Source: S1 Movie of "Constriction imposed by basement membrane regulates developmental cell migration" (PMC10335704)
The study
The authors work on the Drosophila egg chamber, in which nurse cells and an oocyte are enclosed by a layer of follicle cells and, outside that, a basement membrane. They alter basement membrane components and film the border cells, a small group of anterior follicle cells that leaves the layer and moves between the nurse cells to the oocyte.

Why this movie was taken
It compares border cells in control egg chambers and in chambers with less laminin or type IV collagen. Dissected, cultured egg chambers were filmed by confocal microscopy (z stacks every 3 to 4 min). tslGFP (shown in white) marks border cells and a group of posterior follicle cells. Anterior is left. Four panels: top left, control (tjGal4); top right, LanB1hyp, a viable laminin mutant; bottom left, LanB1 RNAi in all follicle cells; bottom right, vkg (collagen IV) RNAi in all follicle cells. The clock (h:min) runs from 00:00 to 03:40. A panel that turns black has presumably reached the end of its recording. Scale bars 20 µm.

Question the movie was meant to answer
Does lowering laminin or collagen IV change how border cells migrate, and if so, how?

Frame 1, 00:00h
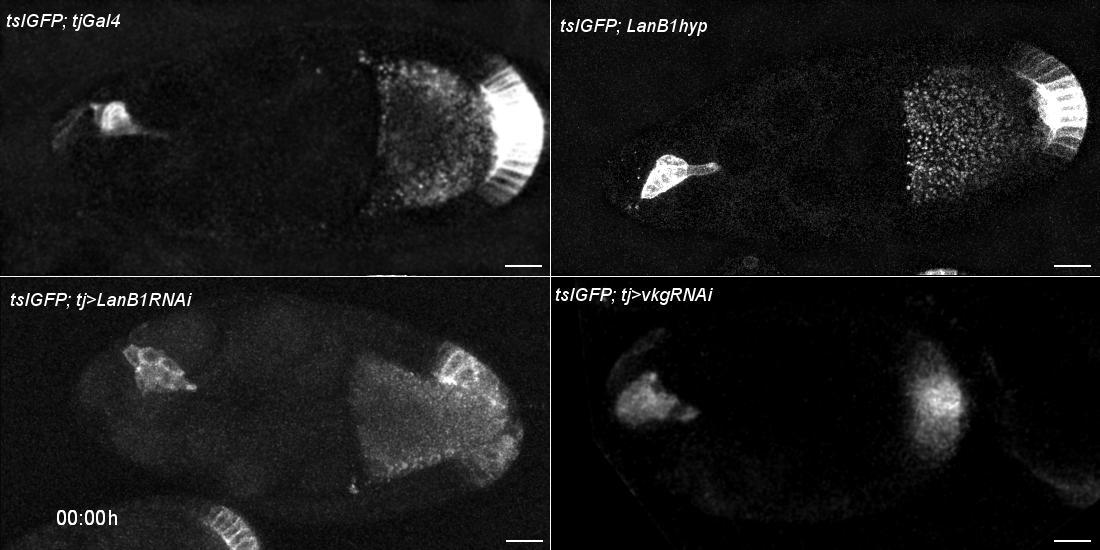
Each egg chamber is at about stage 9, when border cells leave the anterior follicle epithelium and travel between the nurse cells to the oocyte. In earlier work, a pair of non-motile polar cells induces the surrounding cells through JAK/STAT signalling. PVR and EGFR then bias Rac-driven protrusion toward the rear [PMC9556596], and E-cadherin probably gives the cluster grip on nurse cells, because little or no matrix lies along its path [PMC8547955]. Losing laminin or collagen IV could therefore act at detachment, or indirectly through chamber stiffness and nurse cell forces; collagen IV depletion is known to soften the basement membrane [PMC5503509]. RNAi in all follicle cells also includes the border cells, so an effect inside the cluster is possible too.

All four clusters are near the anterior end and each already points a protrusion toward the oocyte, longest in LanB1hyp, so front-rear polarity is established in every genotype. In control and vkg RNAi, tslGFP-positive extensions also reach back toward the anterior epithelium, probably cells or tethers not yet released. Starting positions differ: the cluster centre lies about 145 µm from the oocyte in control, 130 µm in LanB1hyp and 110 µm in LanB1 RNAi.

At the posterior pole, control and LanB1hyp follicle cells form a tall columnar cap. In LanB1 RNAi that cap is broken into uneven patches with a rounded lobe at the pole. Loss of integrin, a laminin receptor, disrupts the epithelium at the chamber ends in other work [PMC6918751], but the two laminin conditions were reported to lower laminin similarly [PMC5507772], so dose alone does not explain the difference.

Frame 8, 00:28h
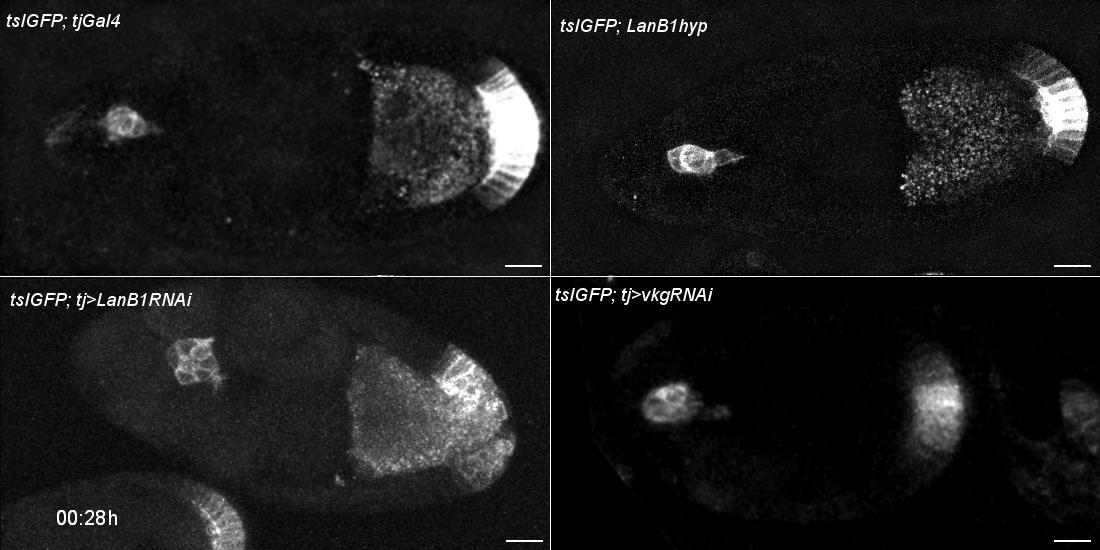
All four clusters are now moving toward the oocyte, and the three matrix-depleted ones have gone further. Since 00:00, the control cluster has advanced about 5 µm, vkg RNAi about 10 µm, and LanB1hyp and LanB1 RNAi about 15-20 µm, while the oocytes barely shifted. One chamber per genotype, possibly at different points of detachment, cannot establish an effect. A softer basement membrane could lower the compression nurse cells put on the cluster, but that is a guess.

In LanB1hyp, the tapered rear is drawn in over the first 16 min, rounding the cluster before it moves on behind a renewed leading protrusion; rear release, probably myosin-driven, seems to accompany the advance. LanB1 RNAi cells also pull in their rear, but the cluster becomes broad, with short projections on several sides, so one dominant leader is not needed for progress here.

The anterior signal in control and vkg RNAi stays behind as the clusters leave, so it is more likely remaining follicle cells than tethers.

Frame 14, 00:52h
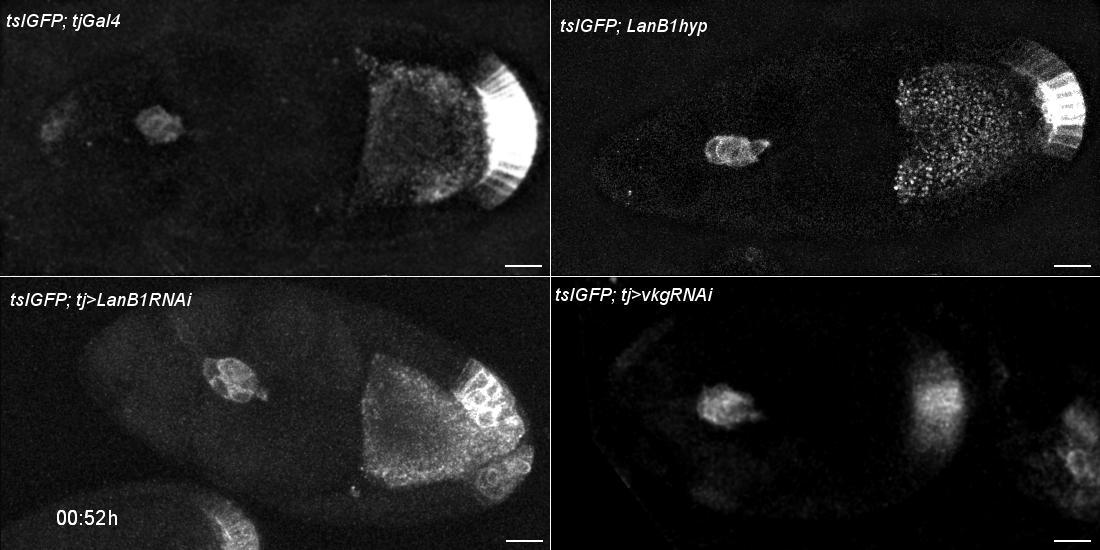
The control cluster has now left the anterior epithelium and is moving at a steady pace, about 20 µm in 24 min, similar to LanB1hyp. Its earlier lag may therefore have been late detachment rather than slower motility, which weakens the first-interval ranking.

The vkg RNAi cluster is now fastest, at about 30 µm, with over half of that gained between roughly 00:32 and 00:40. Its body widens and sends out a side projection, then closes up behind the leading extension and rounds up. The leader probably held its grip on nurse cell membrane while the followers contracted and slipped through, perhaps past a tight junction between nurse cells.

In LanB1 RNAi, the side projections disappear and one short leader faces the oocyte, suggesting that protrusive activity has been consolidated, probably through cell-cell coupling. From about 00:44 a thin, faint tslGFP-positive process also trails from the rearmost cell back toward the anterior, probably a stretched cell or tether that the advancing cluster has not released. The whole chamber shifts almost 10 µm the same way between 00:44 and 00:48, so this cluster's true advance is only about 10 µm. Matrix loss thus does not give uniformly faster movement over this interval.

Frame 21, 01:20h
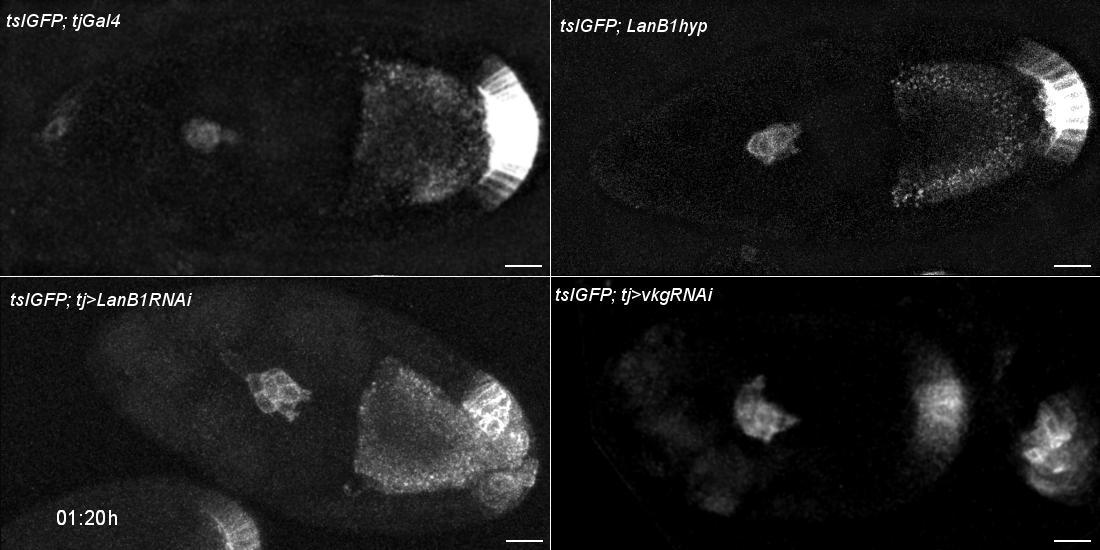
All four clusters keep moving toward the oocyte at similar speeds, and control is not the slow one: it covers about 25 µm in 28 min, LanB1 RNAi about 24 µm, and LanB1hyp and vkg RNAi about 20 µm. The vkg RNAi burst was therefore transient, and LanB1 RNAi has recovered from its slow interval. Once detached, control border cells can match the matrix-depleted clusters, so stop-and-go progress within each cluster is as large as any genotype difference so far.

Protrusive behaviour differs more. The control cluster stays compact behind one slender leader. In LanB1hyp, a second protrusion extends sideways around 01:00-01:08 while the front spreads. It is mostly gone at 01:12, but the oocyte signal drops by half in that same step, so a change of imaging plane may have hidden it rather than the cell withdrawing it. In vkg RNAi, a lateral projection lengthens from about 01:12 while the leader persists, so some cells may be probing another nurse cell junction.

LanB1 RNAi again becomes broad and multi-pronged, so its earlier consolidation was temporary. The thin process still trails from its rear, so at least its back end keeps its place and tumbling is unlikely to explain the new prongs; less confinement by nurse cells or junction geometry could.

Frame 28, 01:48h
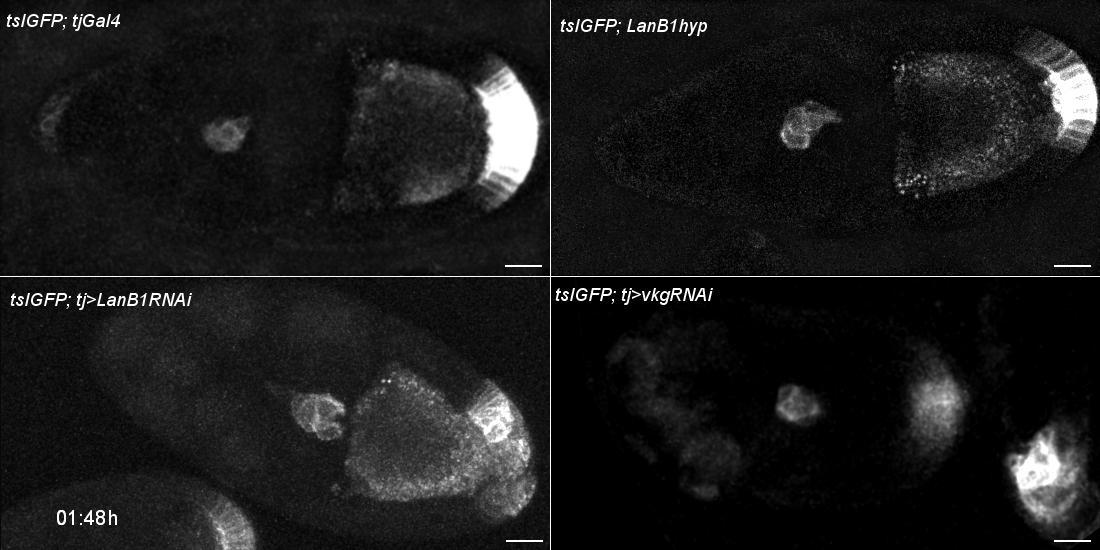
The LanB1 RNAi cluster is now within a few micrometres of the oocyte, while the control cluster still has about 55 µm of nurse cells ahead and LanB1hyp about 30 µm. The oocyte itself is growing toward the clusters: since 00:00 its anterior border has moved roughly 11-15 µm away from the posterior pole in control, LanB1hyp and LanB1 RNAi alike, so arrival is not purely migration but growth does not explain the ranking. The LanB1 RNAi cluster advances about 20 µm as its many prongs shorten, leaving a blunter, notched front; the thin process still trails behind.

The control cluster covers only about 11 µm, barely moving before 01:28 as its slender leader shortens. LanB1hyp gains about 14 µm behind an obliquely turned front.

In vkg RNAi, the lateral projection is longest around 01:24, withdraws by about 01:36, and the cluster then rounds up. Measured against its posterior cap, the cluster gains about 21 µm, and it moves at about 0.7 µm/min while the projection is out, its average pace. The side projection therefore did not hold the cluster back; an apparent surge after 01:36 is largely the whole chamber shifting. The matrix-depleted clusters' lead over control has widened again, which fits reduced confinement, but control pausing contributes and each genotype remains a single chamber.

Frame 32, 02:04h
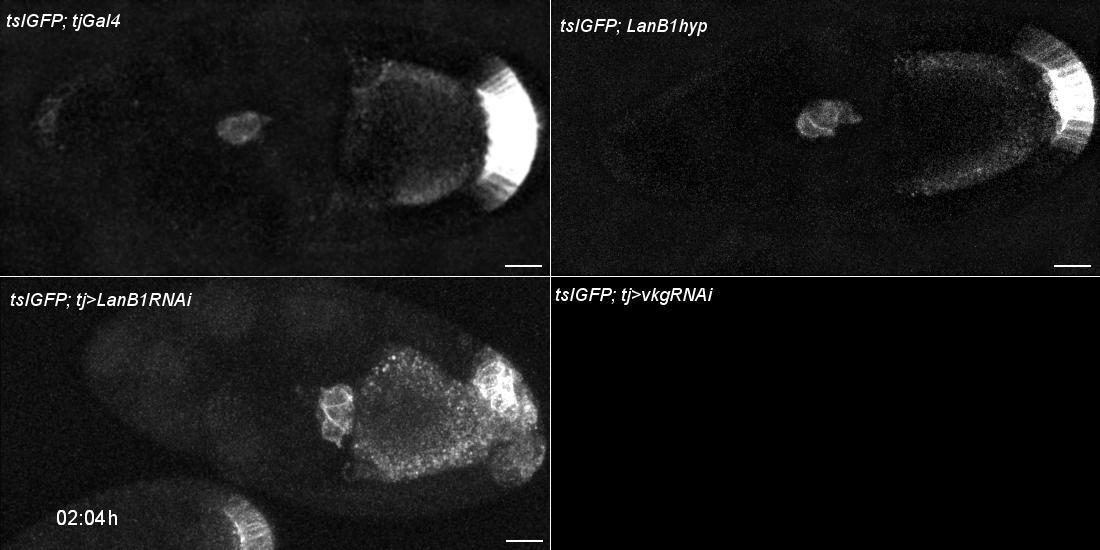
The LanB1 RNAi cluster has reached the oocyte and switched from travelling to spreading along its anterior border. The change is gradual: from 01:48 the body shortens from about 30 to 20 µm along the path and widens from about 25 to 33 µm across it. Probably the rear contracts while the front is blocked by the oocyte, so the cells are pushed sideways along the nurse cell-oocyte boundary, though cluster rotation could contribute. The long rear process persists until 02:00 and is nearly gone at 02:04. The oocyte end of the chamber swings by about 10 degrees in that same step, so the process may have been withdrawn or turned out of view.

LanB1hyp stretches into line with its leader by 01:56-02:00, then the followers close up behind it, leaving about 20 µm to go. The control cluster lengthens behind a short leader, with about 40 µm left. Both fronts gained roughly 11 µm, but the body moved about 12 µm in LanB1hyp and 8 µm in control, so followers keep up better in LanB1hyp here.

The vkg RNAi recording ends after 01:52 with its cluster still en route, so its arrival time remains unknown. By then it had travelled about 85 µm relative to its posterior pole, at least as far as any other cluster at that time and about 20 µm more than control.

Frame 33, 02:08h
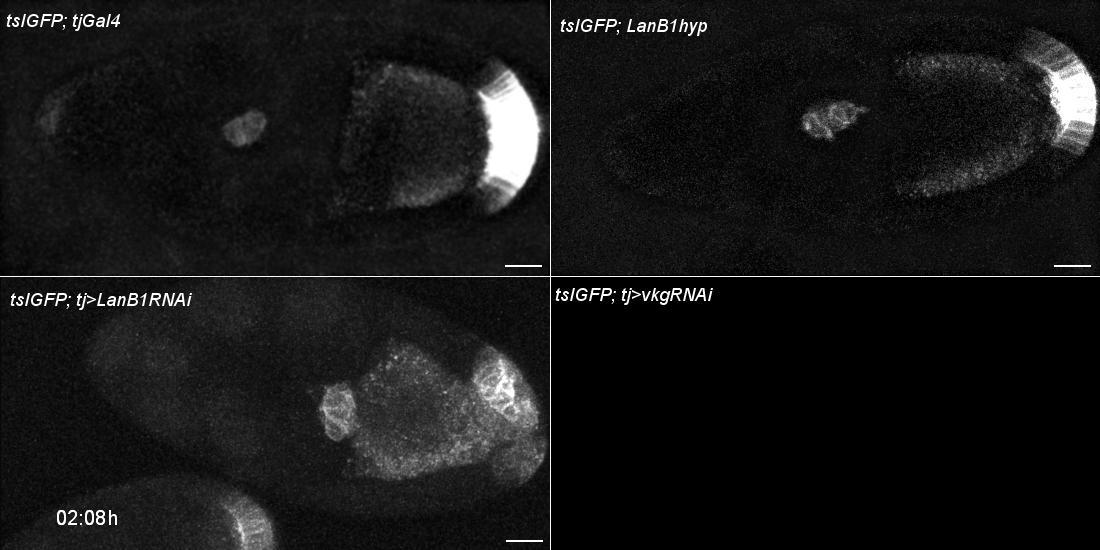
The LanB1 RNAi cluster has settled against the oocyte and is rounding up rather than spreading further. A short projection at one lateral end is drawn in, trimming its width by about 3-4 µm, and its outline becomes smoother while its position changes by only about 1 µm. The sideways spreading inferred at 02:04 therefore has not continued, at least over these 4 min. The cells probably keep their mutual E-cadherin adhesion and cortical tension while the oocyte blocks forward movement.

LanB1hyp is still migrating: front and rear both advance about 3-4 µm behind an oblique leader, so the followers keep pace, leaving roughly 15 µm to go. In control, the body creeps forward about 2-3 µm while the slender leader tip shortens and the cluster becomes more compact, probably between protrusion cycles. These steps are too small to rank speeds, but the order of progress is unchanged: LanB1 RNAi has arrived, followed by LanB1hyp and then control.

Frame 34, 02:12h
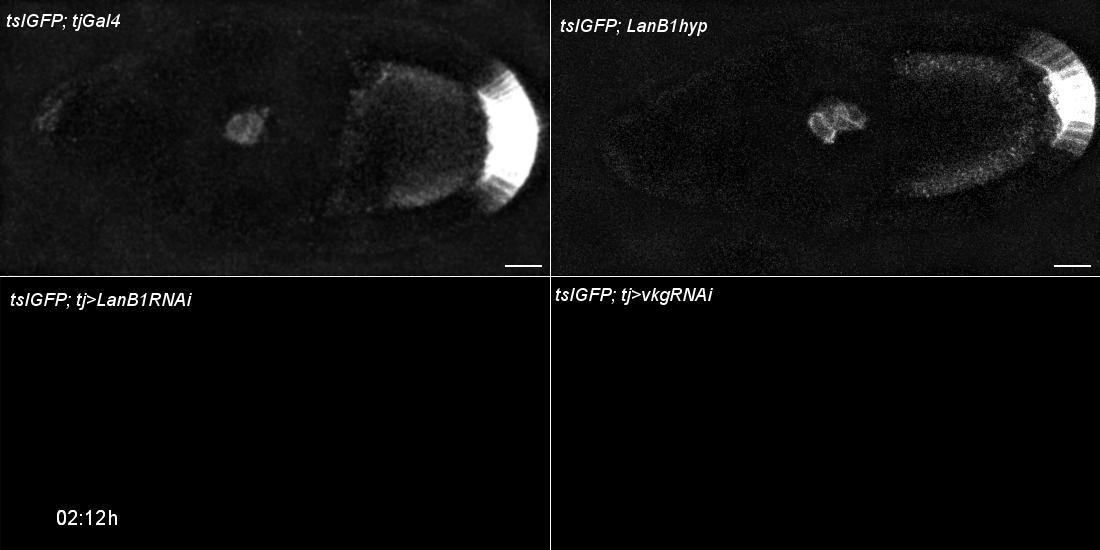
The LanB1hyp cluster is still moving up on its leader, while the control cluster pauses. In LanB1hyp, the rear and body advance about 3 µm, the same step as in the previous 4 min, but the leading tip stays in place and becomes blunter, so the cluster shortens and the small projection on its side bulges out further. Probably the followers contract against a leader that is holding its grip but not extending; the side bulge could be a new protrusion or cells displaced as the cluster compacts or turns. About 15 µm of nurse cell territory remains.

The control cluster rounds up and sends a thin projection obliquely toward the oocyte, while its body does not measurably advance. This fits the protrusion cycling suggested at 02:08, with Rac-driven extension probably restarting before the body follows; it still has about 40 µm to go.

The LanB1 RNAi recording ends with its cluster docked at the oocyte, so whether it stays there cannot be followed. From here, only control and LanB1hyp can be compared.

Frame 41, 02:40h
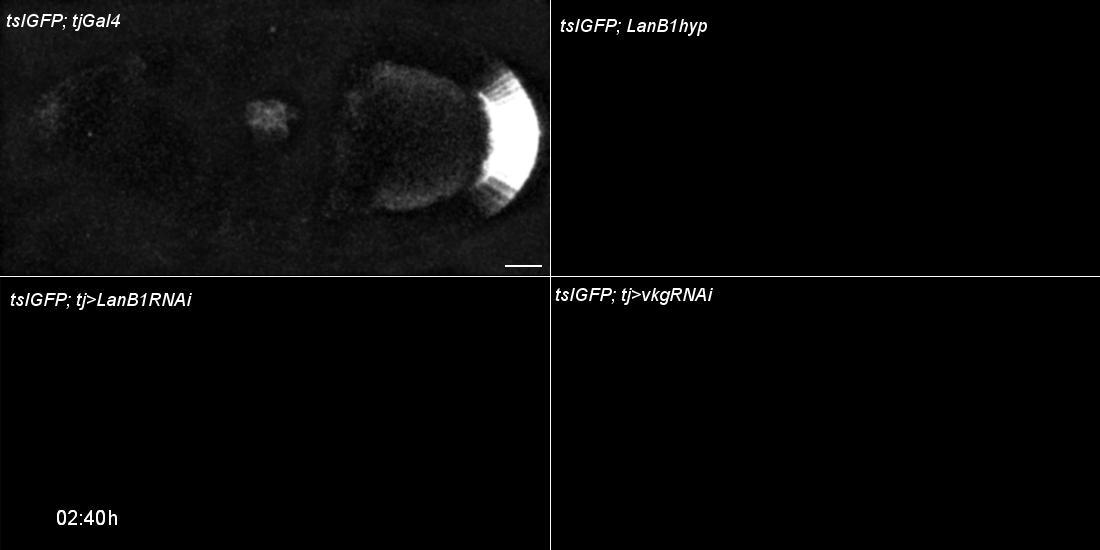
The control cluster is gaining ground again after its pause. Its body advances about 13 µm in 28 min, only 3-4 µm of that before 02:24. The thin oblique projection seen at 02:12 is drawn in, and by 02:32 a short leader points at the oocyte as the body moves up faster. By 02:40 several blunt projections surround the cluster, so a multi-pronged outline is not unique to matrix loss. Roughly 25-30 µm remains.

The LanB1hyp cluster is compacting as it nears the oocyte. Its side bulge is absorbed soon after 02:12, and by 02:32 the rear has advanced about 11 µm but the front only about 6 µm, probably through follower contraction against a slow leader. Borders between its cells change orientation between 02:24 and 02:32, suggesting tumbling or rearrangement. Its recording then ends with about 10 µm to go, so docking is not seen.

Both clusters average 0.4-0.5 µm/min, so the LanB1hyp lead still reflects earlier progress, and only control remains.

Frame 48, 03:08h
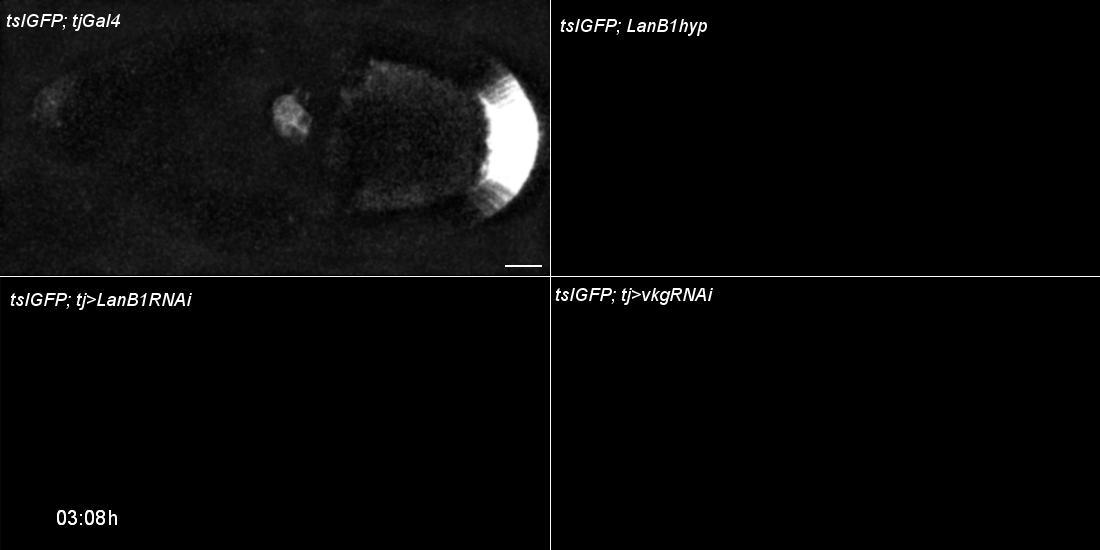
The control cluster keeps migrating through the last nurse cell territory and closes up as it goes. Its centre advances about 12 µm in 28 min and its rear about 14 µm, while the front gains about 8-12 µm depending on whether faint projections count, so follower cells are catching up a little, probably through actomyosin contraction. About 15 µm remains.

The blunt projections seen at 02:40 resolve into two forward prongs by 02:44. No single leader takes over: the front is still forked at 02:52, with its lower prong the clearer one at 02:48. By 02:56 the cluster is round, and short projections come and go until it becomes a compact oval with one thin process angled forward. Probably two cells compete for leadership while E-cadherin coupling holds them together.

Motion at about 0.4 µm/min, slowest between 02:44 and 02:56 while the front is forked, matches the previous interval; an unresolved leader may slow the group. Control remains short of the oocyte an hour after LanB1 RNAi docked; earlier pausing, possibly later detachment and a starting point about 35 µm farther from the oocyte contribute to that difference.

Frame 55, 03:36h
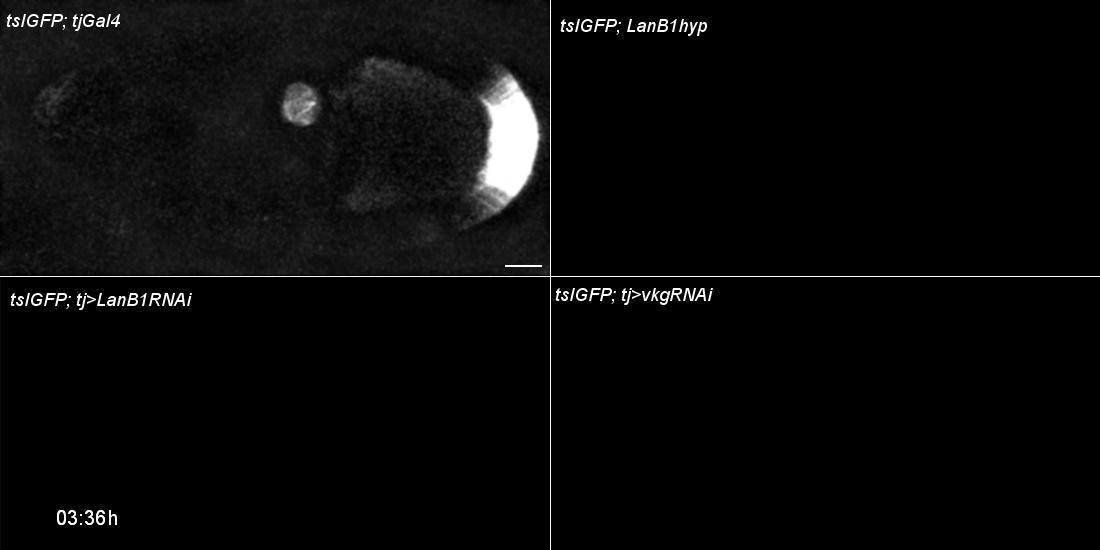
The control cluster makes one more step toward the oocyte, then stalls and slides sideways without docking. Its rear and centre advance about 5 µm, nearly all by 03:20, while a forked, pointed front is extended, most clearly at 03:16. Those projections are mostly drawn in by 03:28, and the cluster becomes a smooth, rounded body with no forward gain afterwards. It also shifts about 6 µm across the chamber, mostly after 03:20, while the posterior cap stays put, so this is not chamber drift.

Probably Rac-driven protrusion lapsed while cortical contraction and E-cadherin kept the cells together, and the cluster either moved along a different nurse cell junction or was pushed by nurse cells. Bright borders inside it change orientation, which fits tumbling. In other work, EGFR ligand draws border cells dorsally near the oocyte, but dorsal cannot be identified here. Declining health in culture could also cause the stall.

About 7-8 µm remains, over 90 min after LanB1 RNAi docked. This late stall widens that gap but has no matrix-depleted counterpart still being filmed.

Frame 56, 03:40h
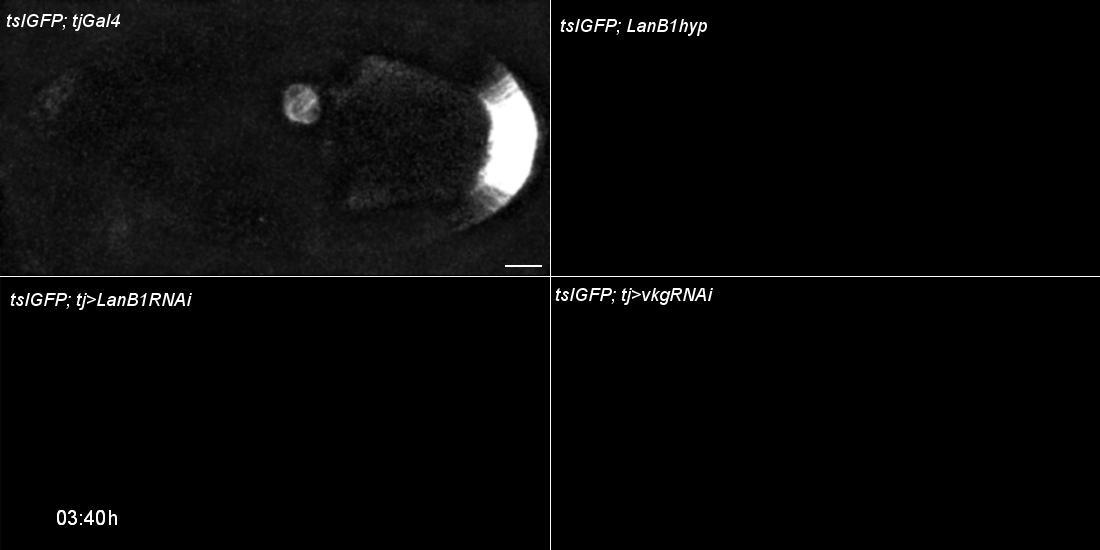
The control cluster stays stalled just short of the oocyte through the end of its recording. Over 4 min its centre moves less than 1 µm and the sideways slide has stopped. It remains a smooth ball about 20 µm across with no clear leader, leaving about 6-8 µm to go. The cells probably remain under cortical tension and E-cadherin coupling without productive Rac-driven protrusion. The bright internal borders change pattern while the outline holds, so cells may be rearranging or tumbling in place, though a small focus shift could also do this. Whether it would dock later is unknown.

Overall, these chambers fit modestly faster or less interrupted progress after matrix loss. By 01:52, measured against the posterior pole, control had travelled about 65 µm, LanB1hyp 75 µm, LanB1 RNAi 80 µm and vkg RNAi 85 µm, so collagen IV loss gave at least as large a lead as laminin loss. Arrival times exaggerate the laminin difference, because the LanB1hyp and LanB1 RNAi clusters began about 15 and 35 µm closer to the oocyte than control. Side protrusions appeared in every genotype. Reduced nurse cell compression remains a guess; this movie shows neither stiffness nor force, and one chamber per genotype cannot exclude differences in detachment time.

